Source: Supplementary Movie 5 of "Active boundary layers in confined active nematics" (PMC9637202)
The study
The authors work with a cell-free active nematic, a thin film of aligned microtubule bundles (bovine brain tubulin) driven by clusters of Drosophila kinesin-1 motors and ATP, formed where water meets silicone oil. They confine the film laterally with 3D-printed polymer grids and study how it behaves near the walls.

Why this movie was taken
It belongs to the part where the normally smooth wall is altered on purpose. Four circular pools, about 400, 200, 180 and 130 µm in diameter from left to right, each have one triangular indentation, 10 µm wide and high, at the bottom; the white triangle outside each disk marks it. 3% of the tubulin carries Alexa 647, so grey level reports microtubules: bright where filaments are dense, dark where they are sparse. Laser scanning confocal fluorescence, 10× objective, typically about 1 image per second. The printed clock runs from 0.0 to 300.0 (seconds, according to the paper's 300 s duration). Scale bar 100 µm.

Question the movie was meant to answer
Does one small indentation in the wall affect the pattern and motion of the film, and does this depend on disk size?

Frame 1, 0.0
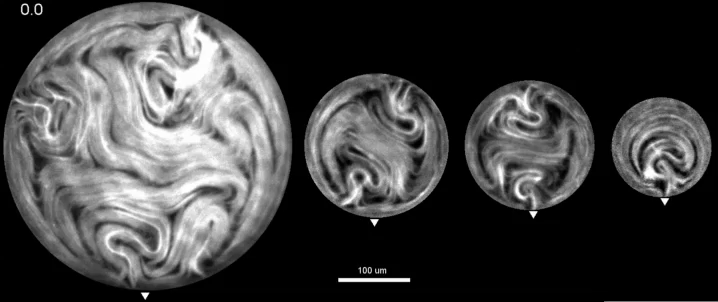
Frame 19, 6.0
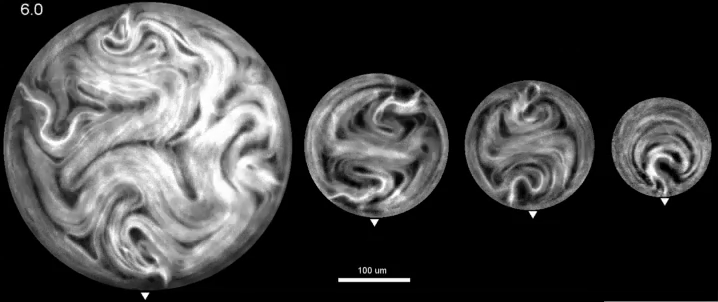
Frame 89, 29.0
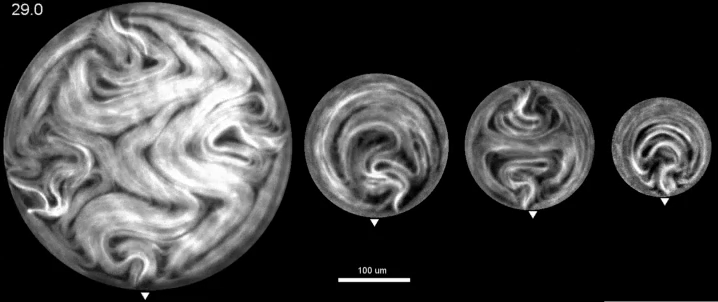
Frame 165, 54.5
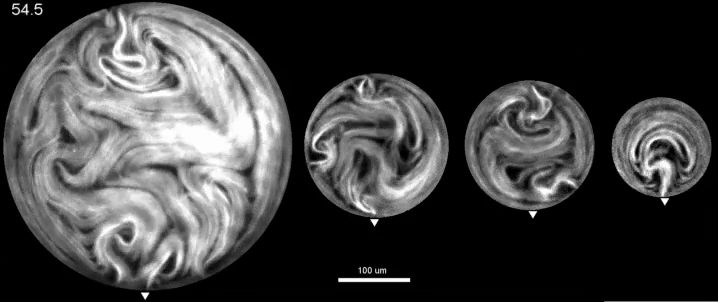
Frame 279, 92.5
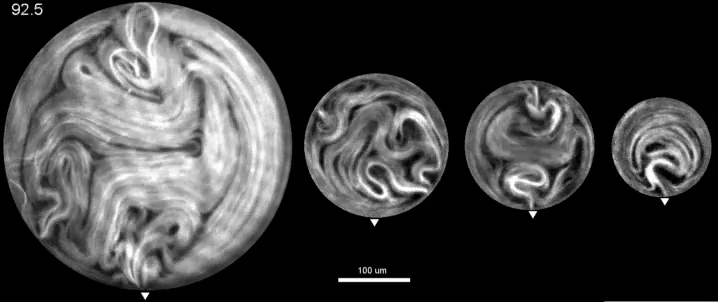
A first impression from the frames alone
One notch-rooted fold silences the rest of the wall in the smallest disk. Every sampled frame shows nested, wall-parallel arches over a single stem at or beside the notch. The notes' count puts a root within 20 µm of the notch about 99% of the time, against a median of 3% for other sites. A wall layer roughly 400 µm long (from the diameter) therefore extends for 300 s almost without buckling elsewhere, although it is made of the same film that buckles at many sites in the larger disks. My inference is that the root works as a sink: it draws wall bundles in from both sides and relieves their compression, so it inhibits other buckles as well as marking a preferred site. The smooth-pool control, where one fold also held for minutes, means confinement could do this without a notch.

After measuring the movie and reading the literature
One notch-held fold, otherwise quiet wall: already published
In the smallest pool a single fold of the filament film stays at the notch for all five minutes while the rest of the wall stays smooth; this is real, but the paper already shows it, and whether the fold itself keeps the wall quiet remains untested.

Whether the fold causes the quiet wall cannot be tested here: no movie adds or removes a fold, and there is no smooth 130 µm pool. The one indirect test did not support it.

An extensile microtubule film lying along a wall tends to bend. Each buckle throws a fold inward and leaves a wall defect, seen as a bright stem rooted on the wall. The first reader saw one such stem in the smallest notched pool, always at the notch, and proposed that it drains the wall and so prevents other buckles.

The observation holds for this disk. The strongest root lay within 20 µm of the notch in 448 of 451 frames and within 25 µm in all. A radial peak more than 40 µm away occurred in none at one threshold and in 16 at a looser one, where drifting specks account for them. In the three larger pools far radial sites occur in 78-95% of frames. It is a root complex: 66 frames show two or more peaks, nearly all near the notch. A strict filter finds only two isolated onsets in the 180 µm disk, so the contrast with that disk is less secure.

The 'sink' half is also seen. Wall texture moves from the opposite pole to the notch on both sides at up to 6 µm/s, and a speck follows the same route. The far wall is mostly stretched and the wall near the root compressed.

The 'silencing' half is not established. If stretching prevented buckles, folds in larger pools should avoid stretched wall. Fourteen of 18 isolated onsets began in stretched wall, no different from chance among root-free sites; looser detection gave no consistent direction. An earlier version favoured compressed wall, but it was confounded by existing roots. Eighteen events exclude only a strong effect.

A smooth 340 µm pool also has one main root with convergent flow and a mostly quiet far wall, although extra folds appear beside the root. Its root wandered by about 110 degrees after a still first four minutes. A five-minute movie therefore shows pinning less strongly than it seems. The two films may differ in activity.

My best account is that confinement allows one root complex, the notch pins it and its vortices feed the wall into it; this is inferred.

The paper already reports a single pinned defect 'without additional disturbances', plots the kymograph (Fig. 3i), and describes and maps converging vortices in the smooth pool. New here are numbers only.

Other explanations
1. Active inhibition by strain relief at the sink (reader's view), about 15% as main cause. For: convergent flow and stretched far wall; in the first, confounded test onsets favoured compressed wall. Against; also, in the smooth pool extra folds arise beside the main root, though that is where the wall is compressed in the small disk, so it does not decide.
2. Pure confinement, with the notch only choosing the angle; part of the favoured explanation. For: frames with two or more roots at threshold 0 fall with size, 0.89, 0.87, 0.78, 0.15. Against pure size control: the 340 µm smooth pool also has one main root, in a different film. For the notch holding position: the smooth root moved from 277 to about 163 deg by 540 s, the notched one stayed within 25 µm in 451 of 451 frames. Over its first 247 s the smooth root's SD was only 15 µm, so a root can stay nearly still without a notch for most of the length of this movie.
3. Advective clearing: disturbances are carried into the root before they grow, about 15%. For: steady inflow. Against: a quarter-wall trip takes roughly 20 s at 5 µm/s (inference), while a wall defect forms in about 4 s in Fig. 2e.
4. Missed detection, under 5%. The same measure finds many roots in three disks and even drifting specks in this one, and the frames show smooth arches.

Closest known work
PMC9637202, the nearest paper opened: same observation, same movie, with kymograph, and convergent vortices in the smooth pool. Left as new: numbers only, namely the wall speed and strain profile of the smallest pool and the onset-versus-strain comparison.
Opathalage et al. (its ref. 28), not opened (guessed id absent); known from the source paper only: periodic nucleation in circular cavities, stress minima just before, controlled differently from this system.
Sanchez et al. 2011 (its ref. 36), not opened, not returned by search: cilia-like beating, cited by the source paper.
PMC10165807 and PMC9617906, search abstracts only: patterned active stress, and bend or buckling instabilities; no wall roots. The remaining searches found nothing closer.

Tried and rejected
A first strain test suggested that buckles start in compressed wall (medians -0.031, -0.040 and -0.014 /s in the 400, 200 and 180 disks against +0.011, +0.021 and +0.008 /s at control sites; 10, 64 and 49 events). Rejected because many of those onsets recur at sites of existing roots, which sit in their own convergent flow; with isolated onsets and a 3-7 s lead it vanished and was inconsistent over detector settings.
Far events in the 130 disk: drifting specks.
Smooth pool: positive thresholds miss its dark-cored root. Rerun at lower thresholds, at -0.3 the root is found in 426 of 443 frames and any site more than 40 µm away in 27 of 443; at -0.2, 315 and 13. By eye, extra folds appear close to the main root at about 110-118, 477-492 and 575-600 s, so it is not a strictly single root. The detector misses some of these, so 27 of 443 is a lower bound.
Not tested: annulus (Movie 1), radial flow, causal order.

